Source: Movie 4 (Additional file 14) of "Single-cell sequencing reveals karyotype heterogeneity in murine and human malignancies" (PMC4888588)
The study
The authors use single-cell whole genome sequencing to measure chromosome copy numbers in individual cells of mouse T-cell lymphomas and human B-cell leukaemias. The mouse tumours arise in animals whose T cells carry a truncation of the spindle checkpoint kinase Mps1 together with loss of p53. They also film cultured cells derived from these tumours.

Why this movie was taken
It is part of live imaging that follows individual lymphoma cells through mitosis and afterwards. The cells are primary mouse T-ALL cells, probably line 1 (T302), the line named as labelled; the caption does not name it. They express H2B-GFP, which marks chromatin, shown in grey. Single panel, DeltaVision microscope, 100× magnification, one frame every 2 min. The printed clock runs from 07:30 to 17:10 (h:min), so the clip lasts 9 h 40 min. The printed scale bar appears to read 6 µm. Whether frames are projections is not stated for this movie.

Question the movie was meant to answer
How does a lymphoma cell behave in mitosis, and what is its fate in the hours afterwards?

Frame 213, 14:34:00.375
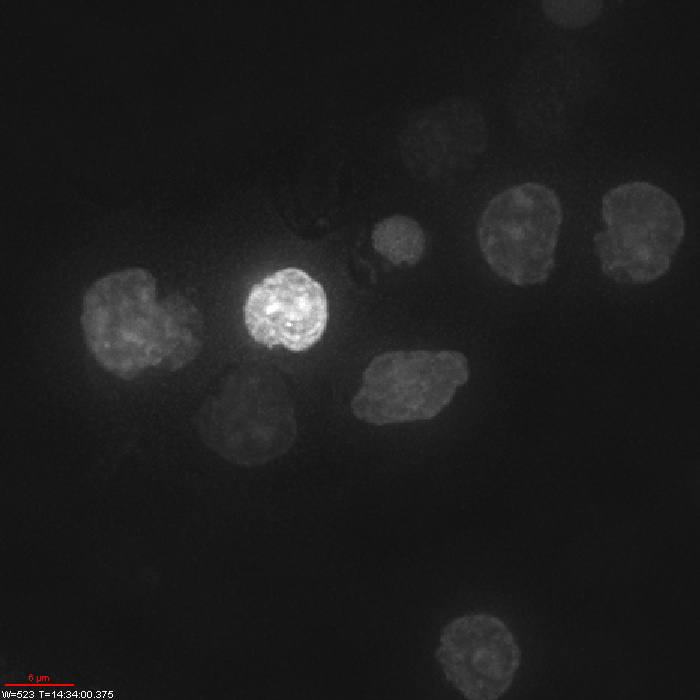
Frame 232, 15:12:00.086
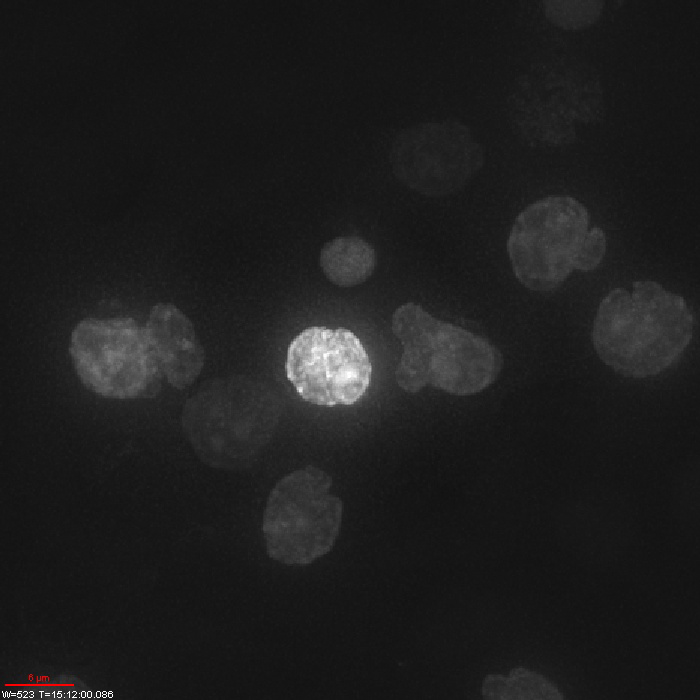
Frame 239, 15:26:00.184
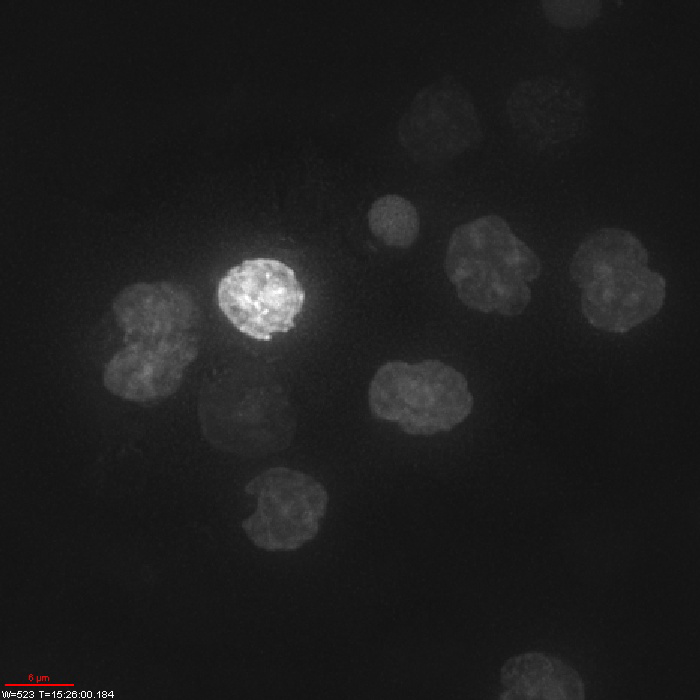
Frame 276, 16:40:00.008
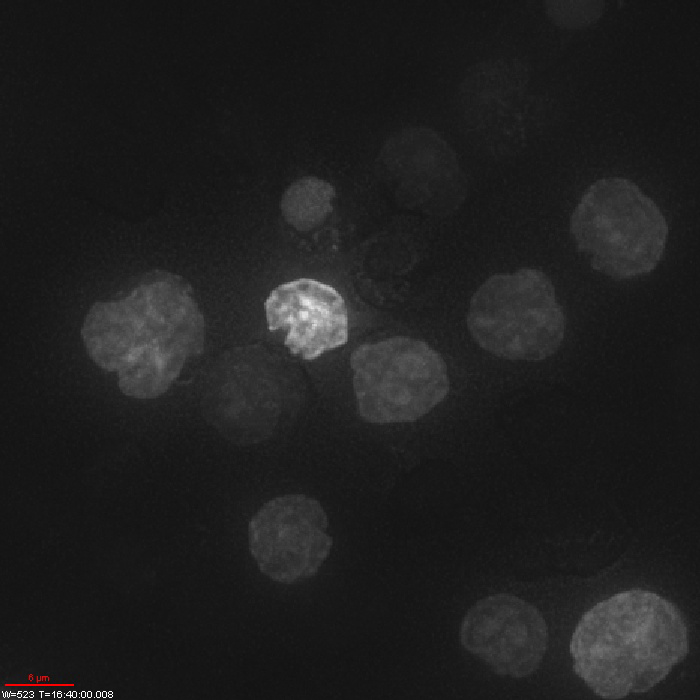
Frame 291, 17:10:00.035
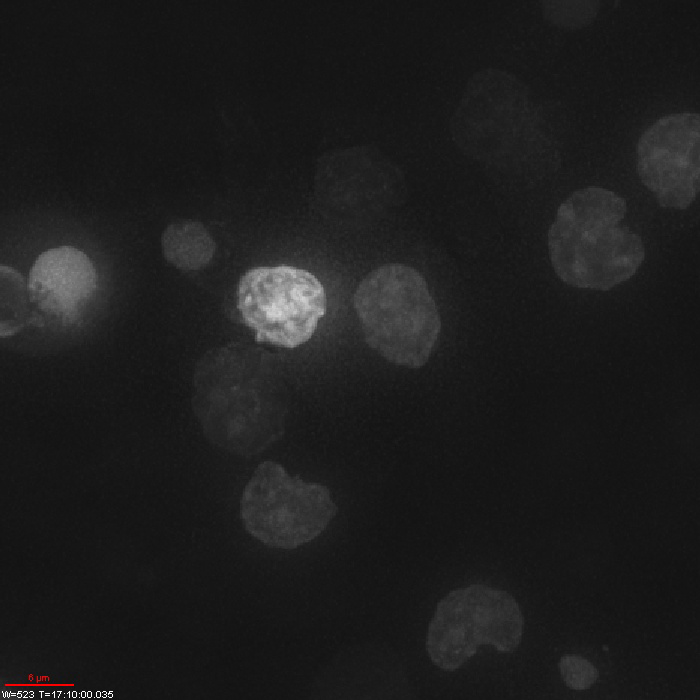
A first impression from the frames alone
One apparently shared cell shows several nuclear death morphologies at once, then ends as a solid body plus a hollow ring. Seen: at 16:52 a large round nucleus with dark gaps, a smaller mottled oval and a neck-like chain ending in a bright-rimmed hollow cup lie together. By 17:00 a smooth bright body is present, touched by a dim ring-like body that is still beside it at 17:10. Known: apoptotic chromatin often passes from rim or ring condensation to collapse. Inference: nuclei or lobes of one cytoplasm may have condensed out of step, or the smaller one took a different route (hollow shell rather than solid pyknosis). If they share cytoplasm, the same caspase activity should reach all of them, so the asynchrony would point to nucleus-intrinsic differences such as envelope integrity or import. Alternatives are two attached cells dying together, early apoptotic fragmentation, or a bystander ring.

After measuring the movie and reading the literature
Dying lymphoma cell ends as ball plus ring
One lymphoma cell that divided abnormally dies hours later: within about 14 minutes its chromatin rounds up, extends into a necked chain and ends as a solid ball beside a faint hollow shell, which looks like ordinary cell death and does not show that its nuclei died on different schedules.

The tests this finding needs cannot be run here: there is no membrane label, death marker, envelope marker or z-stack. The one indirect test of a shared cell outline, a faint disc around the remnants, failed its control. What follows rests on one cell.

The shapes are real. The followed cell leaves a disorganised mitosis with two unequal nuclei, the smaller holding 16-21% of the histone signal. They come together from about frame 108 and stay so for over five hours. At 16:46 the mass abruptly changes shape. From 16:48 to 16:52 there is a round large nucleus, a mottled oval, and a neck running from the large nucleus to a hollow cup. By 16:58 chromatin lines the rim of the large nucleus, and a lower lobe has a dim centre and bright crescent. At 17:00 a smooth solid body of half the former area appears, touched by a dim body whose bright rim is clear by 17:06.

The interpretation is not settled. The forms at 16:52 are not three nuclei at three stages, because the cup is an outgrowth of the large nucleus. The oval is probably the small nucleus. Texture does not decide whether the two nuclei were in step: the large one is above its healthy baseline at 16:50 and 16:52, the oval only at 16:50. After that the lobes overlap, and the collapse falls inside one 2-min interval. The ring's rough signal, 11-14% of ring plus solid body, would suit the small nucleus, but equally an emptied lobe or a bleb.

Shared cytoplasm is plausible, since the authors caption the event as tetraploidisation and both nuclei change within minutes. Two attached daughters remain possible.

The simplest account is ordinary apoptosis, in which nuclei bleb, condense and fragment under contraction (PMC8508646). Nuclear endpoints downstream of caspase-3 are separable (PMC2713420), so mixed forms need no nucleus-intrinsic clock. Cause and mechanism are inferred here, not seen.

There is no replicate: 0 of 3 other movies, one of which is the same cell before death, while the other two film no collapse. The paper reports death of 7 of 7 such cells 4-11 h after mitotic exit, naming this movie as its example, but Fig. 4 shows no death. What remains new is one clear sequence of a known kind.

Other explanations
A. Nucleus-specific fate in shared cytoplasm, the small nucleus ending as the ring and the large one as the solid body: about 12%. For: ring signal (11-14%) is near the oval's 14%; the oval was more textured than the large nucleus at 281. Against: ring identity is lost in the overlap at 283-286; the oval is back at its healthy texture at 282; the hollow cup belonged to the large nucleus; ring totals are rough.
B. Two attached daughter cells dying together: about 17%. For: gap at frames 92-105, no membrane label, failed disc test. Against: together for over five hours, near-simultaneous change, authors' scoring.
C. Unrelated bystander ring: about 4%. Against: no separate dim cell of that size seen arriving in 276-285; dim lobe already there at 285; ring and solid body stay adjacent while they move (286-287, 289-291).
D. Artefact (defocus ghost, splice): about 2%. Against: no duplicated frames; the ring has its own rim and changes position around the solid body. The surrounding disc, by contrast, may well be defocus.

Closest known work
Nearest opened: PMC8508646 (review, passages): apoptotic nuclei show raised permeability, condensation, envelope blebbing, then fragmentation that needs ROCK/actomyosin contraction. Same kind of sequence; differs in not addressing (in the passages read) two unequal nuclei in one cell. Left as new: one filmed example in a tetraploidised lymphoma cell with a solid-plus-ring ending.
PMC4888588 (source, opened): same cell and its death, no morphology.
PMC4490561 (opened, passages): apoptotic T cells bleb and split into large (~5 um) bodies; H2B-GFP tracked in monocytes and kept out of beads. Same setting, different question.
PMC2713420 (opened, passages): nuclear endpoints downstream of caspase-3 are separable; not per-nucleus imaging.
PMC6093910 (opened, passages): caspases enter nuclei before fragmentation; not about several nuclei sharing a cell.
PMC13060922 (search extract only): nuclear blebs have decreased DNA density and H2B, resembling the cup; not about apoptosis in the extract.
Staged ring, necklace and collapse condensation is recalled from memory, not opened. Narrow searches found nothing on asynchronous condensation of nuclei in one binucleate mammalian cell.

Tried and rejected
Faint disc as a shared cell outline: withdrawn, controls show edges of similar strength and the fits are unstable. Texture as proof that the nuclei are synchronous: withdrawn, since the two nuclei have different healthy baselines and 281 and 282 disagree. Bright-gain search for cytoplasm: hidden by glare. Whole-field threshold totals: merged with the bright neighbour. Ring fit at 286: captured the solid body. Ring signal as proof that it is the small nucleus: cut by the frame edge, uncertain background. Additional file 12 as a replicate: same cell. Crescent body in Additional file 13 as a replicate: its formation was not filmed.

